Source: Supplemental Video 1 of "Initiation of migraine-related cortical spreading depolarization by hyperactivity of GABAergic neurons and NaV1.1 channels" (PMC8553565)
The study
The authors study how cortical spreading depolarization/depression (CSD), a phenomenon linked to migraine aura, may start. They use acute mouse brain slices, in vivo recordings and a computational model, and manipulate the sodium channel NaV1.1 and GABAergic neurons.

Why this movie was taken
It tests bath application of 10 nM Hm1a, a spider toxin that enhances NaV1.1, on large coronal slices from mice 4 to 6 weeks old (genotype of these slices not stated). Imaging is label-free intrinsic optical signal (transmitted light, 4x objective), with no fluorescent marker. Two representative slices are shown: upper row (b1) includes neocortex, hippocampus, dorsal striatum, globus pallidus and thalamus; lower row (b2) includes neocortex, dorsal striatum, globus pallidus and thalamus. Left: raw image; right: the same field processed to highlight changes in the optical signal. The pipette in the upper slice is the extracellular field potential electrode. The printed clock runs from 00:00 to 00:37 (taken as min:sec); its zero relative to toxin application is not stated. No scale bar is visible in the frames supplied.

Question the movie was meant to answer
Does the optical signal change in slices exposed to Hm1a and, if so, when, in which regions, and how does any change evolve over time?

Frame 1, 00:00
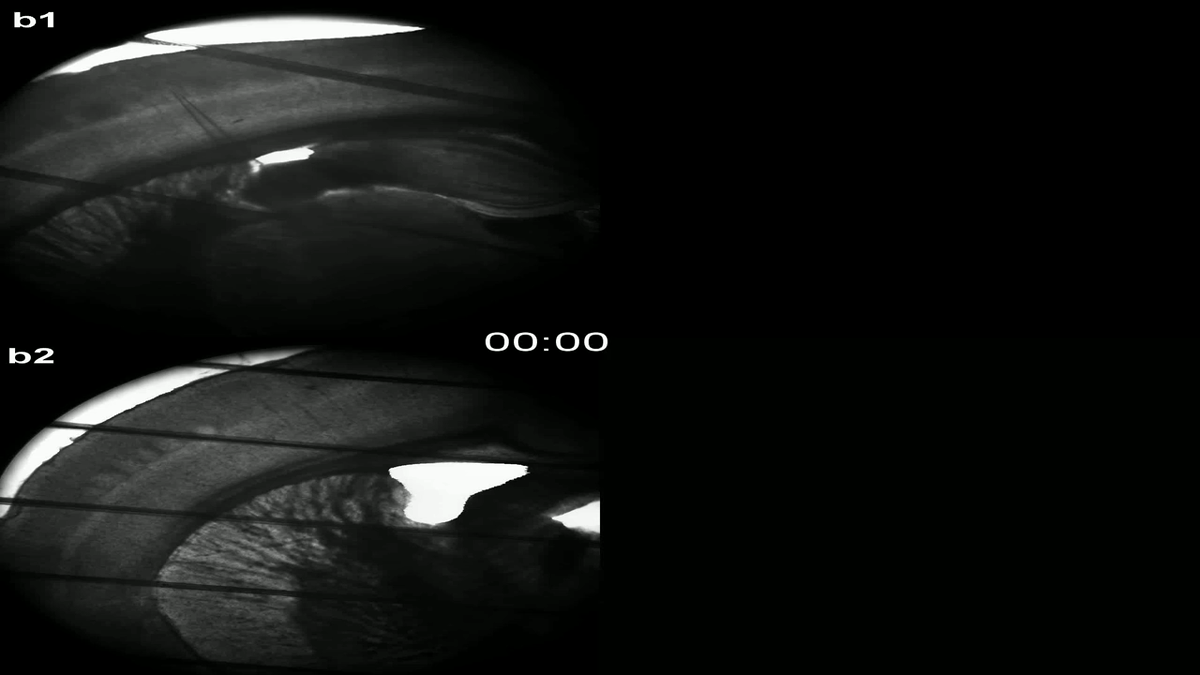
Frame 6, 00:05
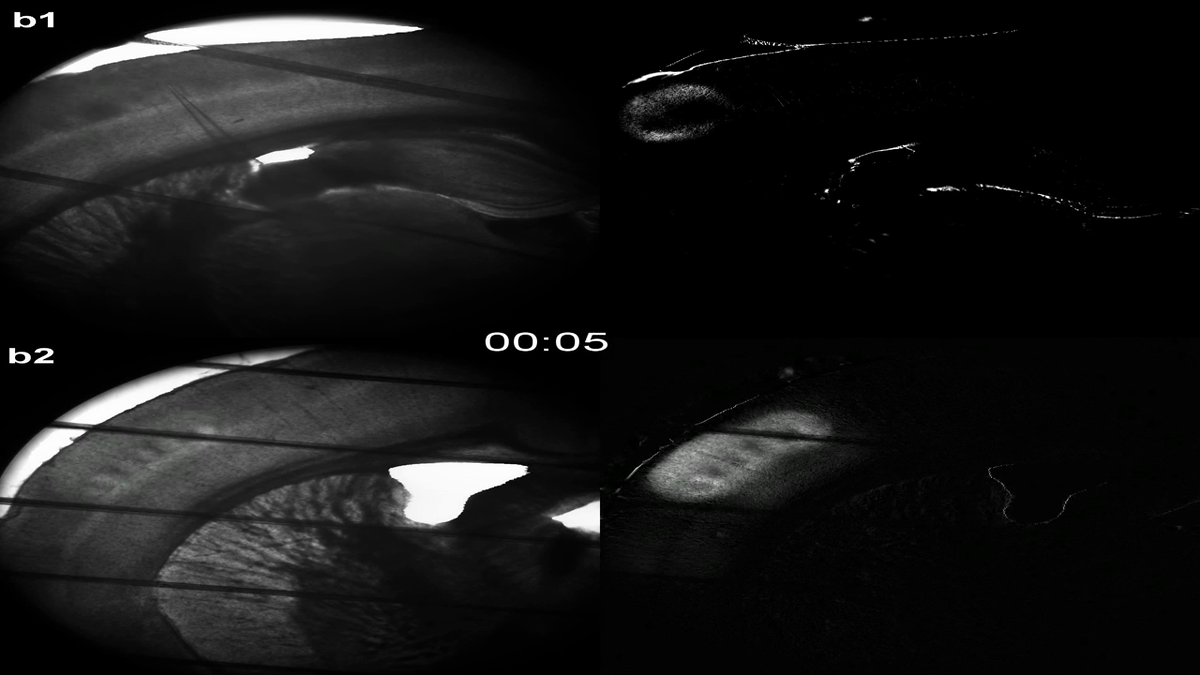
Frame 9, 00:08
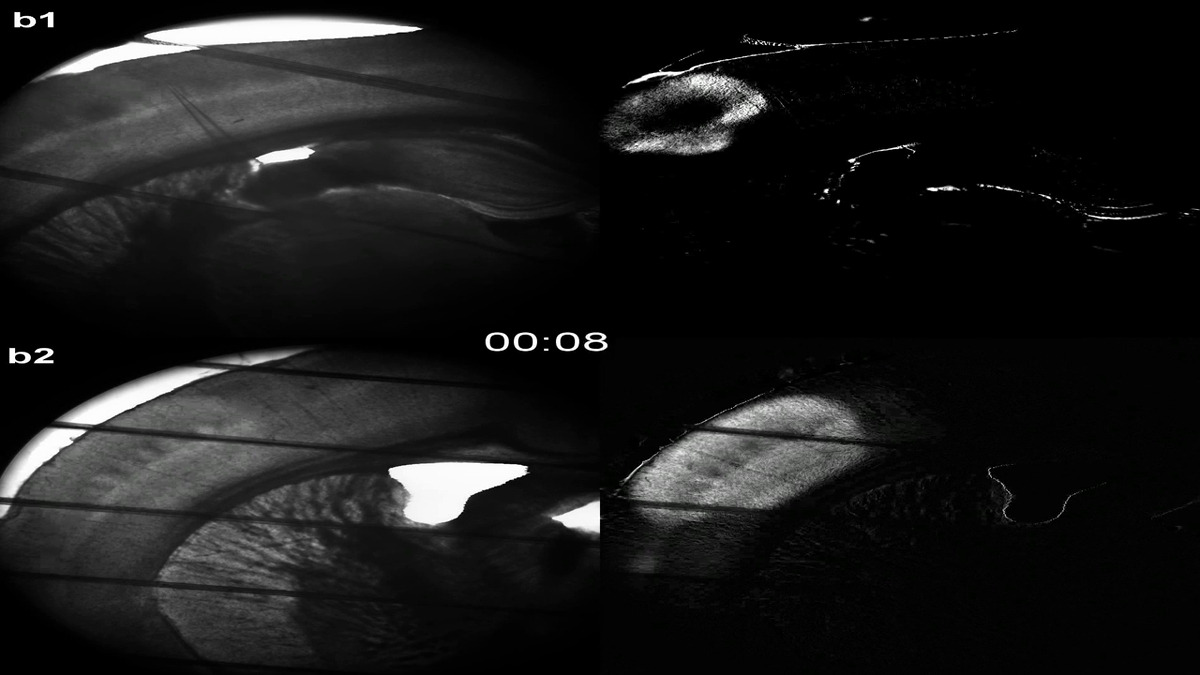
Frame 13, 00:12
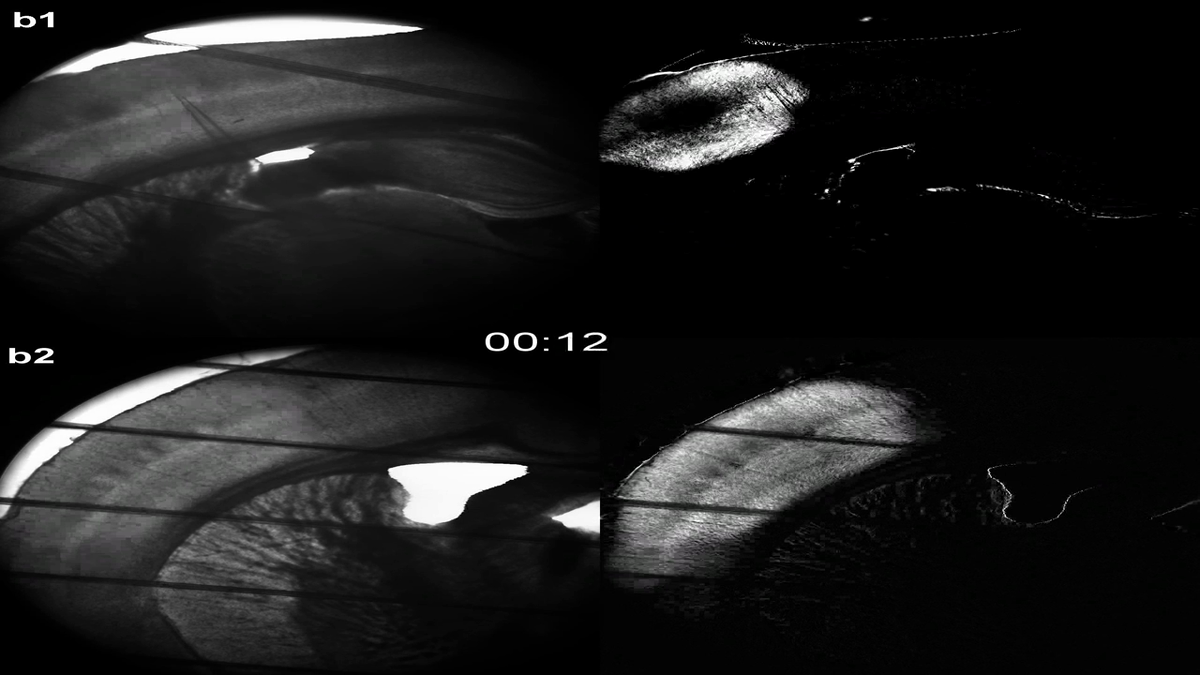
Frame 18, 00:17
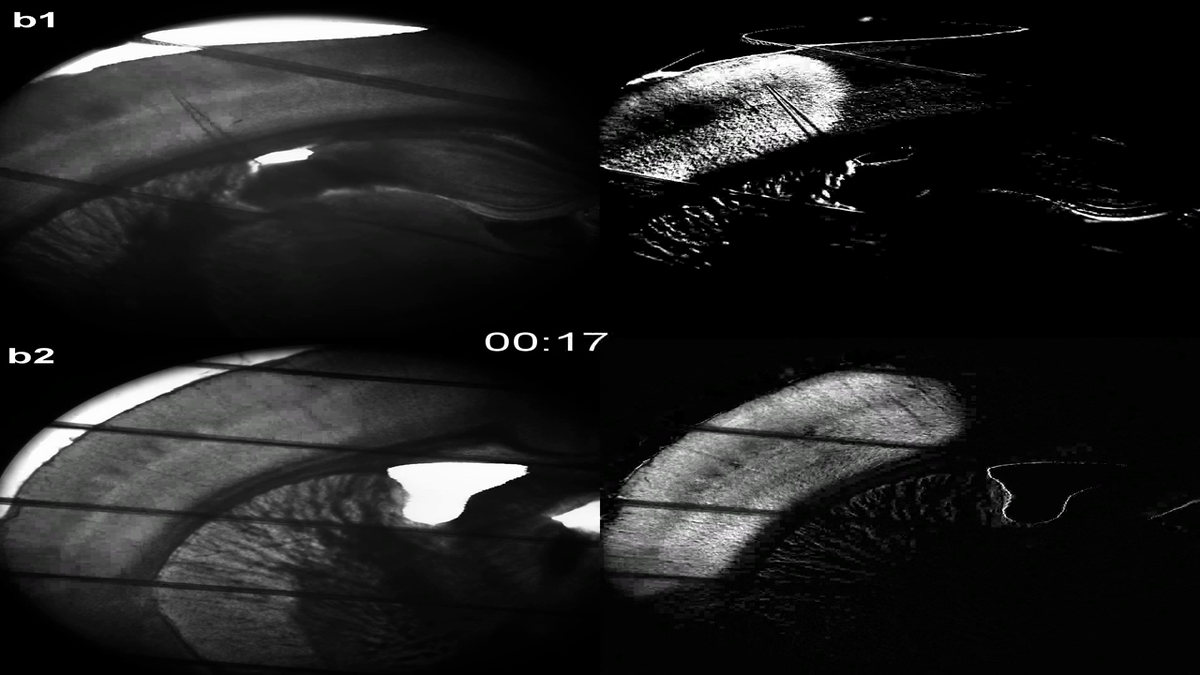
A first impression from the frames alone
The ignition core responds first but swells least, and it overlaps a patch that was already darker at rest. Frames: a small patch in middle cortex is darker than its surroundings at 00:00. From 00:02 to 00:05 a ring forms around this area. The core stays weak while the rim grows intense. My earlier notes put the core's raw brightness slightly above rest, so it is not simply darkening. Established: spreading depolarization usually gives a strong swelling signal where cells depolarize fully. Inference: the initiating tissue may already be partly swollen, beaded or metabolically stressed, which would limit further scattering change. Alternatively, it may have depolarized less completely, or an interneuron-rich patch may have a different optical signature. The lower slice has no comparable hollow core, so this is not an obligatory feature of Hm1a ignition.

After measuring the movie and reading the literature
Dark-centred ring where a brain wave starts
In one of two toxin-treated brain slices, the wave first shows as a bright ring around a weakly changing centre; a spot that was already dark sits inside that centre, but it does not respond first, and the cause of the weak centre cannot be told from this movie.

What cannot be tested comes first: the movie has no frames from before ignition, no electrode in the core and no histology, so the cause of the weak centre stays open.

A spreading depolarization normally makes slice tissue more transparent as cells swell. The first reader saw the wave appear as a ring with a weak centre, over a spot already dark, and proposed that igniting tissue swells least. The pattern occurs in 1 of 2 Hm1a slices; the other has a solid origin.

The ring is real. At 00:12 the centre has brightened 3-4%, while equally bright tissue elsewhere in the wave has brightened 13-16%. The processed panel independently reads near zero in the centre. The dark spot is real too, about 17% below its local background.

The link between them is weaker. The first signal is a C lateral to the spot, fitted origins also lie lateral to its centre, and the spot never crosses threshold. 'Responds first' is not supported. The spot fills only a third of the hollow, and resting darkness does not predict response in general (r = 0.04).

My leading explanation, at about 35%, is that most of the hollow had begun to brighten before the reference image, and the spot is a separate weakly responding feature. For it: the processed panel is exactly zero at frame 1; the non-spot hollow later falls 5% after gaining only about 3%, while the spot does not decay; and the figure's time labels run 3-5 s ahead of the movie clock by eye. Against it: no bright halo is seen at rest, though that test is weak (placebo SD 8%); a 3-5 s lead predicts a larger hollow; the fitted start is not before zero; the undershoot nearly vanishes against frame 1 and is partly shared by early deep rim.

A truly weak ignition site is nearly as likely, about 30%. Video 6, with a pre-light reference, has a weak core, but two pipettes sit in it. Video 5 has a weak deep zone away from its earliest focus. No other movie pairs a hollow with a resting dark spot (0 of 5 opened; two usable).

The paper shows the ring in Fig. 1D and the anatomy in Fig. S2, without comment in the passages read. The nearest paper opened, PMC5736969, shows barrel-centred starts and layer-dependent optical amplitude in ischaemic slices. What remains is one unexplained event. A raw stack beginning a minute before ignition, over several Hm1a slices, would decide.

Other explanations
(a) True weak swelling at the ignition site (first reader's idea), about 30%. For: Video 6; no halo at rest in b1. Against: b2 is solid, the earliest visible signal is lateral to the spot, and the Video 6 core holds pipettes. Pre-swelling, beading and incomplete depolarization are all untested: no electrode in the core, no histology, no earlier frames.
(b) Inert or damaged island beside the origin, with the wave passing around it, about 20%. For: the spot never crosses threshold and shows no decay. Against: the hollow is about three times the spot's area, and its non-spot part does decay.
(c) Layer or barrel anatomy, about 10%. For: the spot lies just above the bright mid-cortical band, and the atlas overlay places barrel field in this region. Against: tissue further along the same layer changes 13-17%.
(d) Display threshold or local transmission alone, under 3%: rejected by baseline-matched raw values. Remaining few percent: codec effects or other causes.

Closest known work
Nearest: PMC5736969 (opened, passages), oxygen-glucose deprivation in rat barrel-cortex slices. Same: depolarization starts focally in one or more barrels; transmittance rise differs by layer, largest in L2/3; later fall attributed to beading. Differs: ischaemia, not Hm1a; no hollow origin or resting dark spot in the passages read. Left as new: only one Hm1a event with a weak centre enclosing a resting dark spot, cause unknown.
Also opened: PMC8094470, SD focus area by background-subtracted imaging in rat slices; PMC10408042, optical and patch recording near a KCl initiation site in mouse slices; PMC12136302, related mouse-slice work on propagation. None gave a core-against-rim comparison in the passages read. PMC3430631: title and abstract opening only.

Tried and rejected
Display threshold or dim baseline as sole cause: rejected. Resting darkness predicting weak response in general: rejected, r = 0.04 within the wave and -0.15 outside the hollow; another dark area of 855 px brightened 13.6%, though vignetting contributes. 'Core first': not supported by onset maps; raw threshold crossings of f3 inside the core are unreliable because of block-holding. Bright-halo-at-rest test of the reference explanation: no halo, but placebo scatter too large to decide. Undershoot as a mark unique to the hollow: withdrawn, deep early rim shares it in part. My earlier statement that a 3-5 s lead matches the hollow's size: withdrawn, it predicts too large a radius. Medial cortex as late control: dropped because the wave reaches it. Video 7 maps failed.

